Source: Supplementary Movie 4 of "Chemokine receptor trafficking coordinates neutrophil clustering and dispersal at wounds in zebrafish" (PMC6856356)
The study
The authues cut the ventral fin of living, anaesthetised zebrafish larvae 3 days after fertilization, film neutrophils by spinning disk confocal microscopy, and ask how two chemokine receptors, Cxcr1 and Cxcr2, behave in these cells and what they do for migration.

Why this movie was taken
It is a zoomed view, focused at the wound, of the larvae in Supplementary Movie 2. Left panel: Tg(lyz:Cxcr1-FT). Right panel: Tg(lyz:Cxcr2-FT). The lyz promoter drives expression in neutrophils. Each receptor is fused to a fluorescent timer (sfGFP plus tagRFP); only sfGFP is shown (green). sfGFP matures in under 10 min and is quenched in acidic surroundings, so green shows where the receptor is in the cell, including recently made receptor. The word WOUND on each panel marks the wound area. Frames are 30 s apart; the movie starts within 2 min of wounding and lasts 60 min. No clock is printed. Scale bar 25 µm.

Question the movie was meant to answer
Where in the neutrophils is each receptor found while the larva responds to a fin wound, does this change over time, and do the two receptors differ?

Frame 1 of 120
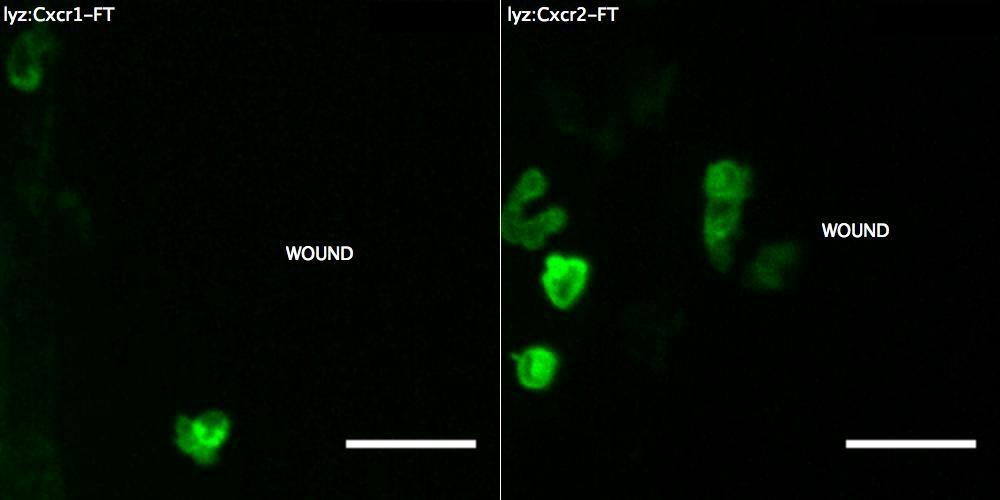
Neutrophils in the larval fin are starting to respond to a cut made only minutes ago. Damaged fin tissue is known to release attractants, including Cxcl8-family chemokines, which neutrophils sense through the G protein-coupled receptors Cxcr1 and Cxcr2. In human neutrophils, CXCL8 drives both receptors off the plasma membrane into endosomes (PMC6321254), where receptors are recycled or degraded, so surface level sets how long a cell stays responsive. Because acid quenches sfGFP, receptor sent to lysosomes should darken, while receptor at the surface or in near-neutral compartments stays visible.

At this starting point both receptors outline the cells. Of the two clear Cxcr1 neutrophils, one sits at the ventral edge of the tail's blood-forming tissue and the other is already in the fin; both have a bright rim, and the one in the fin also holds bright internal signal, perhaps newly made receptor in the secretory pathway. Cxcr2 neutrophils are more numerous and some already lie close to the wound; most show a rim around a darker interior, probably nucleus and cytoplasm, though the lowest also has a bright interior. Their shapes vary from rounded to elongated and branched, as expected of motile cells, but one frame cannot show direction. Brightness differs between cells, through expression or focal depth, so distribution within each cell is the safer comparison.

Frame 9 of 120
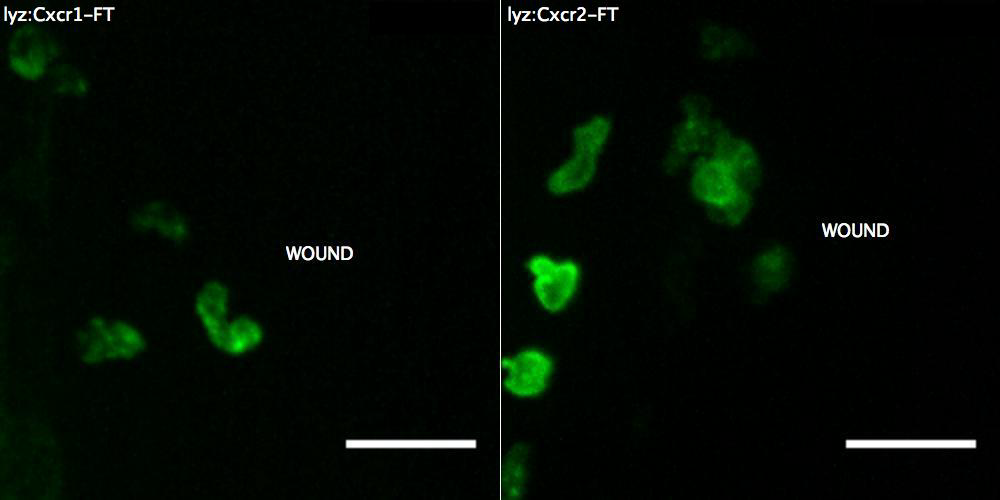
Neutrophils in both larvae are now migrating into the wound region, which fits chemotaxis toward cues from the damaged tissue, though not every cell responds. The bright Cxcr1 neutrophil stretches, then turns toward the wound, covering about 23 µm in 4 minutes, and two fainter Cxcr1 cells advance behind it. Such reshaping suggests actin-driven protrusion at the front and contraction at the rear.

Several Cxcr2 neutrophils converge beside the wound and form a small cluster. The two brightest cells farther away barely move and keep a sharp Cxcr2 rim, so they may not yet have sensed enough attractant. In the clustered cells the rim is harder to see, and one newcomer holds small bright dots, possibly early endosomes carrying internalised receptor. Overlap and focus could also blur the rim, so this is only a hint.

Cxcr1 is patchier in its moving cells: they already carry roughly four times as many small bright spots per cell area as the Cxcr2 cells (about 1.5 against 0.4 per 100 µm²). Membrane folds could produce some of these, and part of the difference may precede the wound, so it does not yet show a response to ligand.

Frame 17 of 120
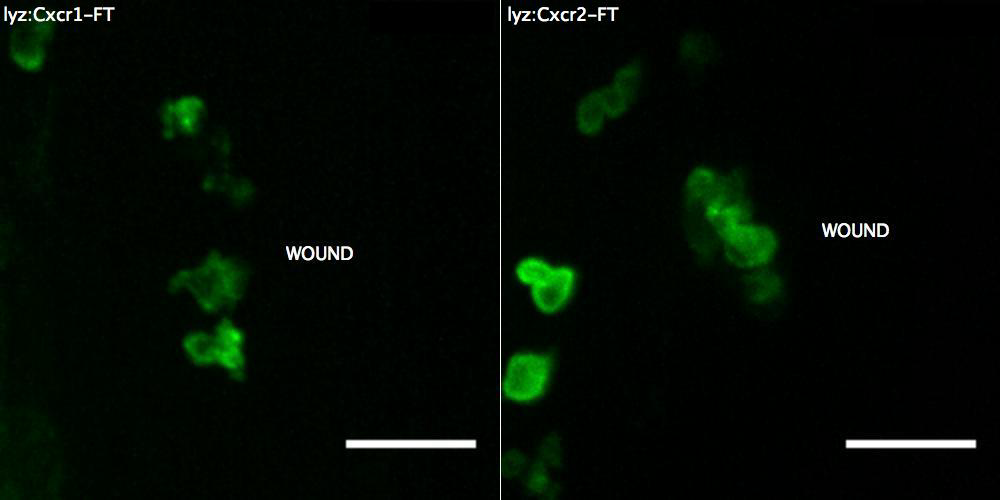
Neutrophils keep arriving at the wound, and early arrivals now hold position there while still reshaping. One Cxcr1 follower travels about 22 µm in these 4 minutes, swings past the earlier leader and settles beside it. Another comes from farther up the fin at a similar pace. The leader makes little net progress but keeps changing outline, so its motility machinery is still active, perhaps because cues are similar on all sides.

Cxcr1 stays visible as edges and uneven patches, with a bright spot in the newest arrival. The travelling follower was briefly brighter at its front than its rear, probably from folded membrane in protrusions rather than receptor polarisation.

The Cxcr2 cluster stretches along the wound, and rims are clear again in at least two of its cells, so their earlier blurring was probably overlap or focus, not lasting internalisation. Brightness between them may be stacked membranes. The two bright distant cells remain nearly stationary and sharply rimmed. Both receptors therefore still appear at least partly at the surface, though Cxcr1 cells remain the spottier (about 1.9 against 0.4 small bright spots per 100 µm² of cell).

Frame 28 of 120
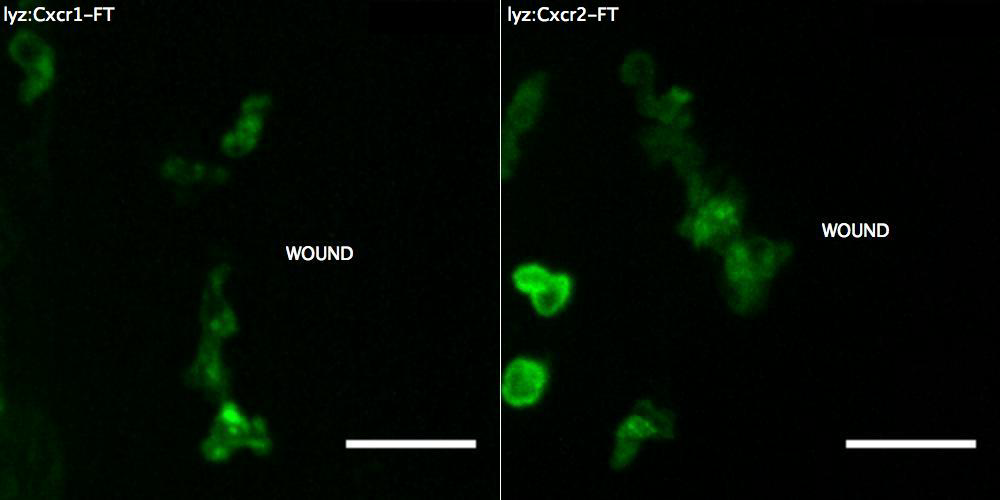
Neutrophils at the Cxcr1 wound remain motile rather than settled. The brightest cell reshapes almost in place for about 3.5 minutes, then travels roughly 19 µm along the wound in the last 2, and its neighbour stretches out behind it. They may be following shifting cues or each other.

In these wound cells, Cxcr1 lies in uneven patches with only partial outlines, and the brightest cell repeatedly shows a strong spot, at its rear while it travels. Endosomal or secretory receptor could explain this, as could folded membrane. A distant Cxcr1 neutrophil still has a ring, so redistribution near the wound is possible.

More Cxcr2 neutrophils are joining: a dotted cell advances about 20 µm from farther away, and others line up behind the cluster. Clustered cells again look mottled, with few clear rims, so my earlier dismissal of internalisation was too firm. The stationary distant cells stay sharply rimmed. Small bright spots are still about four times denser in Cxcr1 than in Cxcr2 cells, a steady difference, although a spot need not be an endosome and crowding can hide some.

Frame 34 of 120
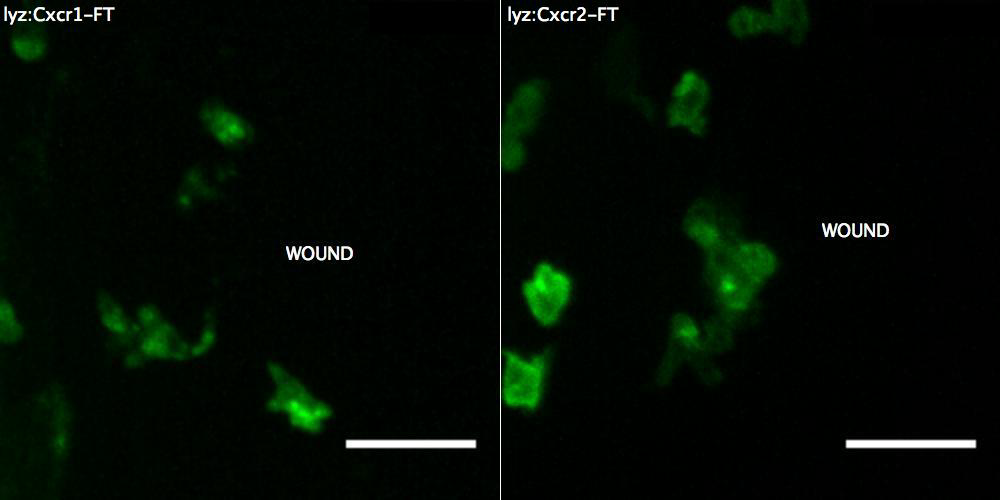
Neutrophils at the wound are now choosing individual directions, which suggests local or conflicting cues rather than one shared gradient. The brightest Cxcr1 cell crawls another 14 µm or so along the wound, while its neighbour breaks off, sends out a side protrusion and pulls its body about 12 µm away from the wound, trailing a long tail, and meets a newcomer. This weakens my idea that it was following the leader.

Cxcr1 remains patchy in these cells. The leader's bright spot stays at its rear for most of the interval, then lies on the opposite side once the cell reshapes, so it is not a fixed rear domain; mobile vesicles or folded membrane both fit.

The dotted Cxcr2 cell travels roughly 20 µm to the cluster, whose cells stay mottled with only partial rims. A neighbour left apart as the line breaks up shows a clear rim, so Cxcr2 loss is not uniform near the wound. The distant bright cells become angular, perhaps beginning to respond, but retain their rims.

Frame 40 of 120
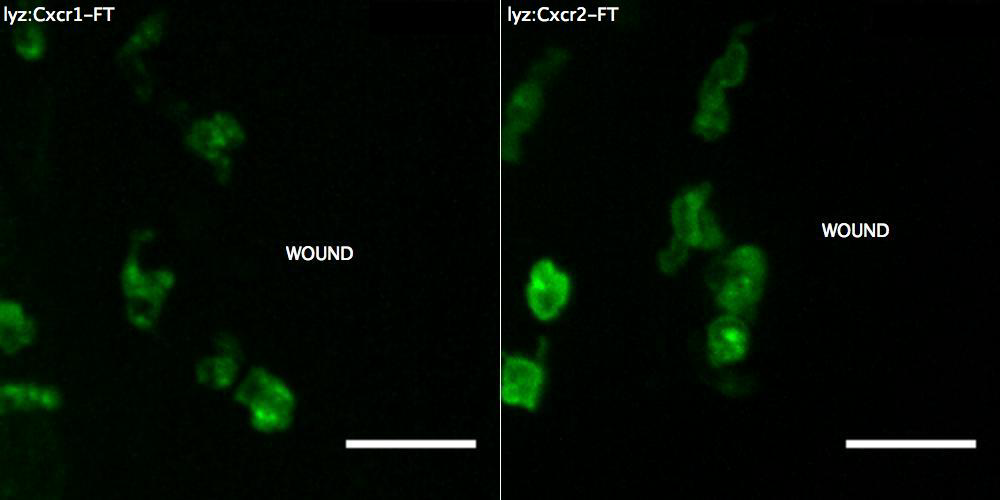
Neutrophils now come together and part within minutes, so traffic at the wound is two-way. The Cxcr1 newcomer crawls about 23 µm in 3 minutes and settles beside the brightest cell. The neighbour it passes heads the other way, and a thin strand briefly spans them, probably a retraction tail, before the neighbour shortens and branches. Another Cxcr1 cell, farther back, turns away from the wound.

Cxcr1 remains uneven, but the brightest cell, now rounder, shows a partial rim around darker interior, so some receptor is probably still at its surface.

Two Cxcr2 cells follow each other toward the cluster; the first stretches thin, travels about 22 µm and joins it, its rim clear on the way. Migration therefore does not itself strip Cxcr2 from the surface. As the cluster loosens, its lowest cell shows both a rim and a bright internal spot, perhaps an endosomal or secretory pool. The distant bright cells stay put and the upper one rounds again, weakening my suggestion that they were beginning to respond.

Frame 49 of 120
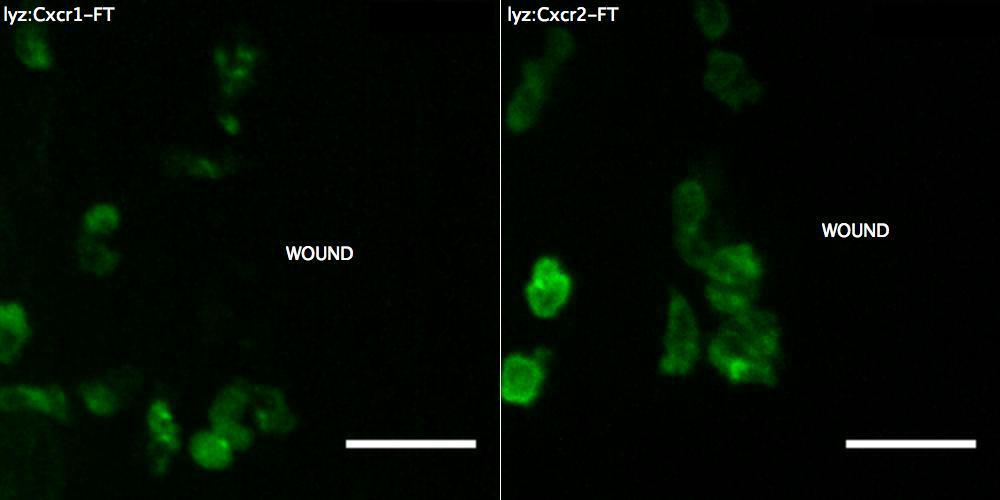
Neutrophils keep forming brief groups, now in the Cxcr1 larva too, probably guided by short-range signals from the wound and each other. My earlier "settles" was premature: the Cxcr1 newcomer backs off several µm, returns and merges outlines with the brightest cell, and the compact group is loosening again within about 1.5 minutes. Another Cxcr1 cell enters from farther back, covering about 20 µm in 2 minutes, while the cell that left the wound rounds up.

Cxcr1 is blotchy in the incoming cell, and a rounded cell in the group looks filled rather than rimmed. Internal receptor is possible, but so is a focal plane grazing the surface.

Cxcr2 cells file roughly 20 µm into the cluster, with partial rims still visible in the upper cell and the wedge-shaped one beside it. Its lower part keeps a shifting bright patch, fitting a mobile internal pool or overlapping membranes. The lower distant cell withdraws a long protrusion without travelling, so its motility machinery works, and its Cxcr2 rim persists.

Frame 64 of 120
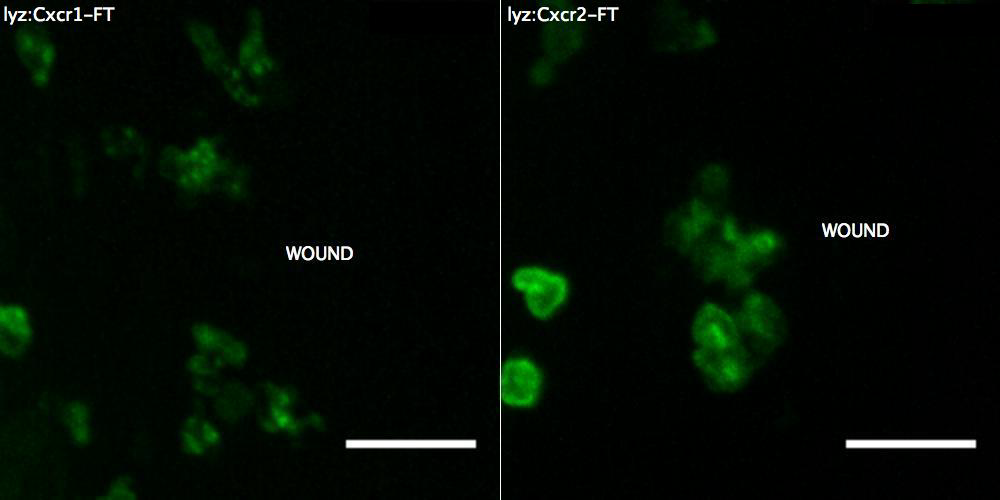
The receptors' locations now diverge more strongly in the two groups of wound neutrophils. The compact Cxcr1 group loosens, and from about 4 minutes into this interval its cells show discrete bright dots and broken edges. Other Cxcr1 cells farther along the wound are dotted too, and small bright spots now average about 2.9 per 100 µm² of Cxcr1 cell, roughly twice the opening minutes, against 0.5 for Cxcr2. Dots persisting while the cells reshape favour internalised receptor in near-neutral endosomes over my grazing-focus explanation. Not every spot is an endosome, though: one bright tip farther along the fin stays in place for over 5 minutes on a thread drawn out by its moving cell, probably anchored membrane. The Cxcr1 cell far from the wound, at the edge of the blood-forming tissue, keeps its ring, fitting local ligand exposure. One rounded cell in the group is dim and smooth, so the pattern is not universal.

Cxcr2 cells also have bright internal patches, but one in the lower cluster now shows a clear rim as well, so surface receptor persists despite a long stay at the wound. The distant upper cell extends a broad lobe, still sharply rimmed.

Recruitment continues: a Cxcr1 cell crawls roughly 20 µm in 5 minutes to join another, and a faint Cxcr2 cell covers a similar distance to the cluster, which separates into two groups.

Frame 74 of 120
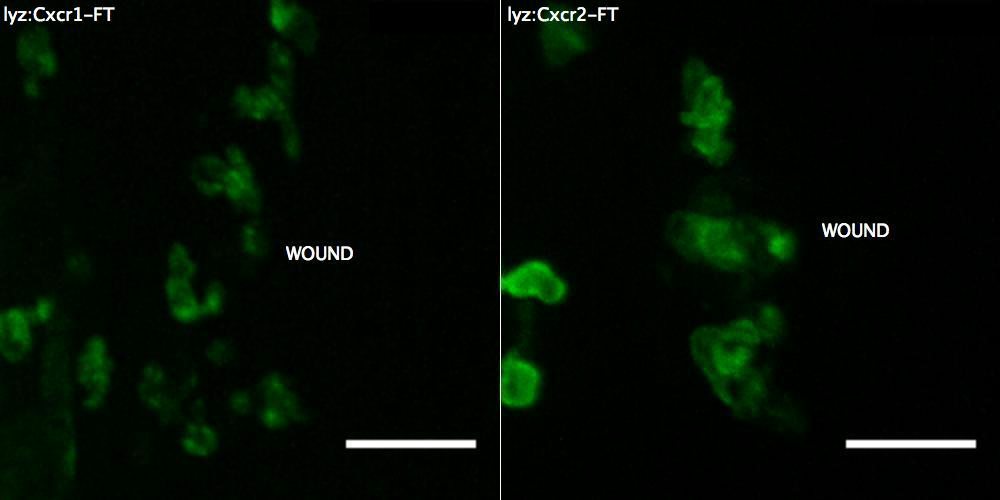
Neutrophils are still being drawn along the wound, and the Cxcr1 pattern now looks tied to local exposure. A Cxcr1 cell crawls about 35 µm in 4 minutes along the fin tissue behind the wound edge, fastest in the first half, and meets a dimmer cell coming the other way. While travelling it shows a partial rim around a darker interior, but after the meeting it looks patchy with a bright spot. Ligand-driven internalisation nearer the wound would explain this, though overlap with the dim cell could too. One nearly stationary Cxcr1 cell keeps its dots arranged as a ring, so I should not have favoured endosomes so strongly: these dots may sit at or just beneath the membrane.

A Cxcr2 neutrophil advances roughly 14 µm toward the upper group, mottled but still outlined. In the lower group, a cell repeatedly shows a rim around bright internal material while reshaping, so surface and internal Cxcr2 probably coexist. The distant upper cell extends its lobe away from the wound without travelling far, still strongly rimmed.

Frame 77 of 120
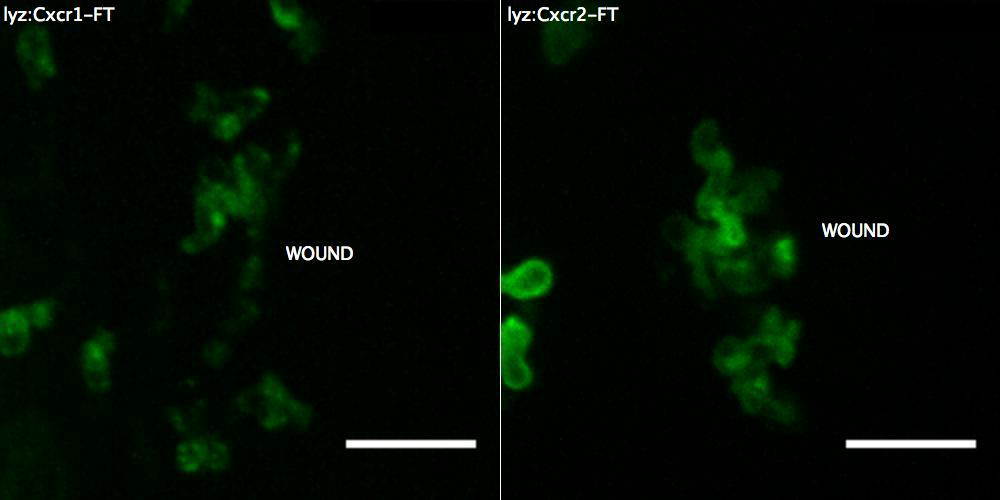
Neutrophils at both wounds are gathering into denser groups, and they do so quickly, probably drawn by wound chemoattractants and perhaps by signals from neighbours. In the upper Cxcr2 group, cells send a narrow process toward the middle cluster, stretch across the gap and join it, their leading edge advancing roughly 15 µm in about a minute. The separation of Cxcr2 cells into groups was therefore temporary. One of these cells shows a clear Cxcr2 ring just before the stretch, and curved outlines remain visible after joining, which again argues that fast migration at the wound does not require clearing Cxcr2 from the surface. The bright spot at the junction could be overlapping membranes.

A Cxcr1 cell likewise moves about 15 µm into its neighbour, mostly within 30 seconds, leaving a tapering, probably contracting rear. The Cxcr1 in this group is broken into patches and spots, with little continuous rim, though crowding blurs the comparison.

Of the two distant Cxcr2 cells, the upper shortens its lobe into a teardrop while the lower pushes a process about 6 µm toward it. Both stay sharply rimmed, so these cells can move and may respond to a neighbour even though they do not travel to the wound.

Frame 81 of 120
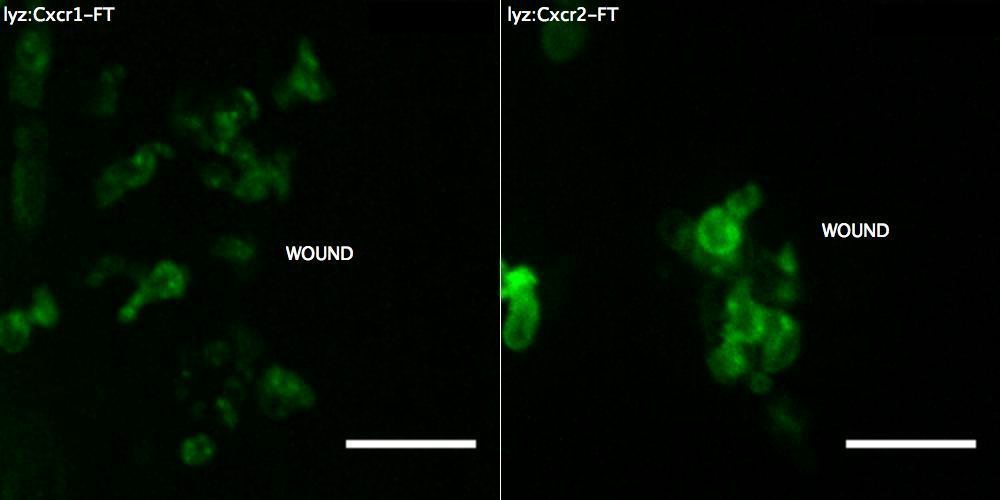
Neutrophil groups at the wound are exchanging members even while more cells accumulate overall, so my "gathering into denser groups" holds for any one group only for moments. In the Cxcr1 group, one cell peels off, stretches with a trailing tail and ends about 13 µm farther from the wound after 1.5 minutes. Meanwhile another Cxcr1 cell crawls about 20 µm toward the wound in 2 minutes, with a broad front and a narrow, knobbed rear that is probably a contracting uropod. It shows a patchy partial outline, while the lower dotted cell compacts into a ball and keeps its dots.

The Cxcr2 cells that bridged to the middle cluster pull in their process. One then rounds up with a clear rim around bright internal material, strong evidence for surface Cxcr2 persisting in a cell at the wound alongside a probable internal pool. Others leave the middle cluster for the lower one, mostly in the last minute.

The two distant Cxcr2 cells touch; the bright contact is probably two apposed membranes.

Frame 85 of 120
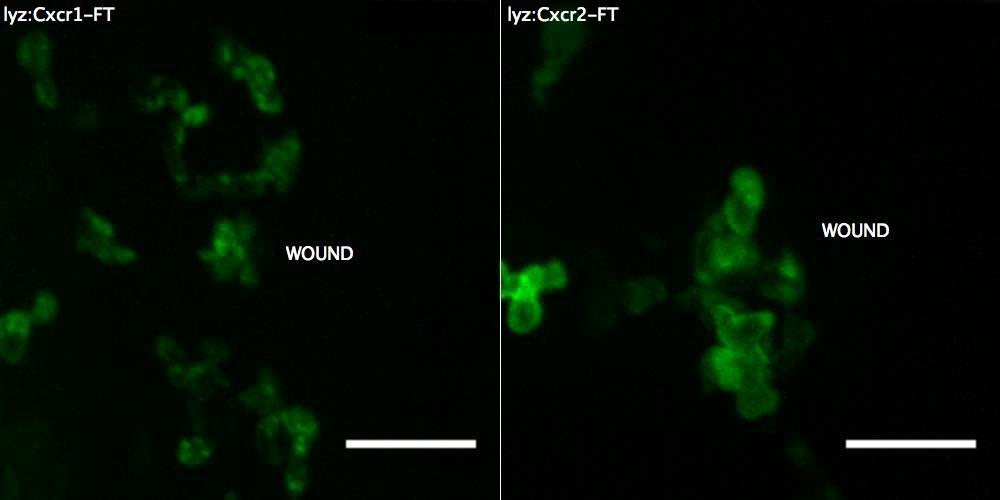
Neutrophils at the Cxcr1 wound keep regrouping. The cell advancing on the wound covers about 14 µm in two minutes and ends merged with the dim cell there. Its Cxcr1 signal concentrates in a narrow, then curved rear before the two form a compact, lobed pair, which supports a contracting rear packing membrane together. Cells of the upper group spread around a dark gap, leaving thin, dotted strands along its edges. These are probably stretched tails, perhaps following tissue boundaries.

A Cxcr1 cell above them briefly shows a rim, then turns lobed and patchy within 30 seconds as it meets the group. Reshaping or overlap explains this more easily than internalisation, so my link between patchiness and local exposure needs caution.

The rounded Cxcr2 cell keeps its rim for a minute, then its group stretches and looks mottled, yet curved outlines reappear, including in a wedge-shaped cell of the lower group. Surface Cxcr2 thus still persists at the wound, while the distant pair stays in contact and brightly rimmed.

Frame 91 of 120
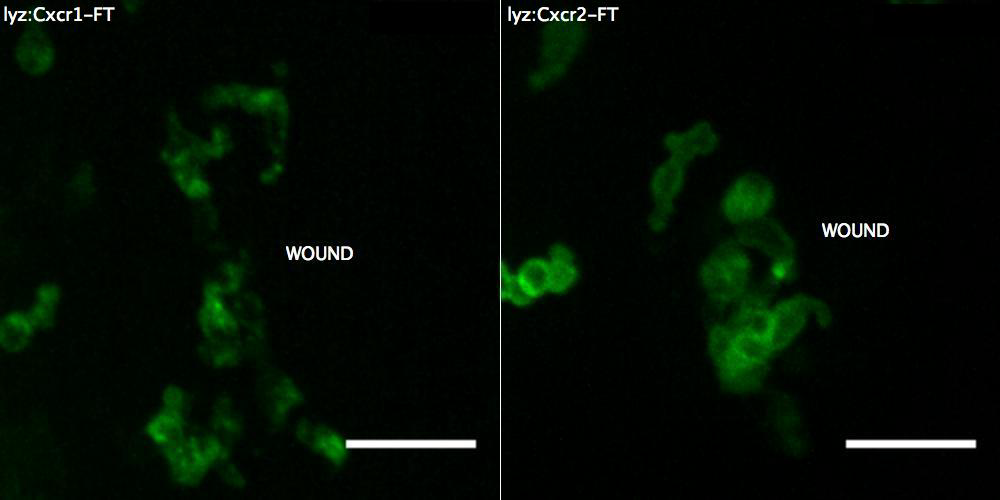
Neutrophils are now travelling mainly along the wound margin, as if patrolling between local cues. One Cxcr1 cell that was behind the wound stretches and crawls about 38 µm in 3 minutes, at its fastest in the first two, then joins the lower group. At full stretch it shows paired edges around a darker interior, so some Cxcr1 probably remains at its surface, though with uneven brightness. The compact pair also slides about 12 µm along the wound, then stalls with a bright patch. The upper cells elongate into thin, dotted strands, where stretching and internal receptor remain hard to separate.

A Cxcr2 neutrophil behind the cluster turns alongside it instead of joining, covering about 25 µm with a thin but largely continuous outline. Several lower-cluster cells regain sharp Cxcr2 rings, and one extends a hooked protrusion, so surface Cxcr2 persists about 45 minutes after wounding. The rounded upper cell looks filled, however, so the receptor difference is a tendency, not a rule. The distant bright cells now form a row of at least three touching, rimmed cells, so these slow neutrophils also gather, but away from the wound.

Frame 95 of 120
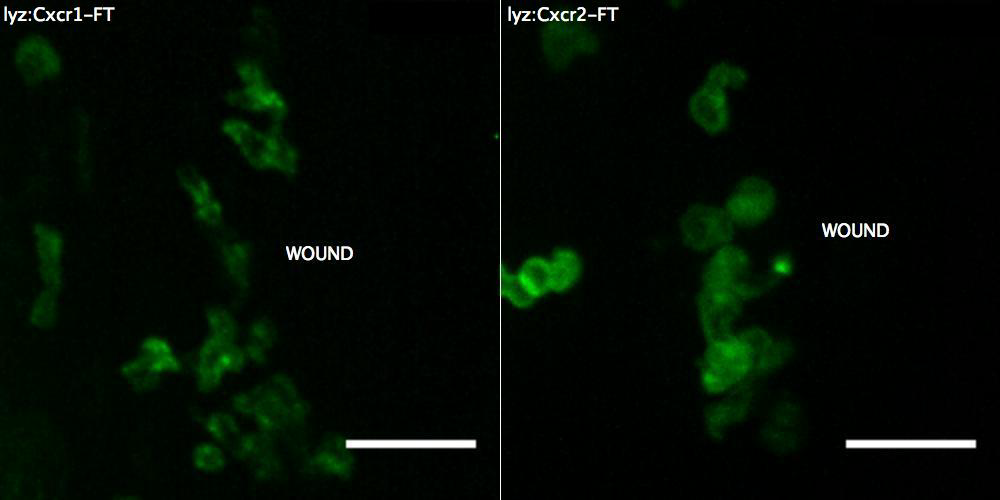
Neutrophils continue to sort by individual movement, and receptor pattern depends partly on cell shape. In the Cxcr1 larva, the compact pair slides into the rising lower group within about a minute. A bright cell then separates and moves away from the wound, though the mixing hides which one it is. Above them, the thin strands shorten into separate cell bodies that keep dotted, broken edges. Stretching alone therefore does not explain the dots, which could be membrane clusters or vesicles near the surface. The Cxcr1 cell behind the wound, at the edge of the blood-forming tissue, pulls its ringed rear into a rod within 2 minutes, and the ring fades, so losing a ring need not mean internalisation.

A Cxcr2 cell leaves the cluster's side, crawls about 15 µm along the wound and rounds up with a clear rim. In the cluster, a crescent-shaped cell withdraws while its bright Cxcr2 spot stays put on a thin strand, more likely bunched membrane at an anchored tip than a mobile endosome. Other clustered cells look filled, but the row of distant cells stays rimmed.

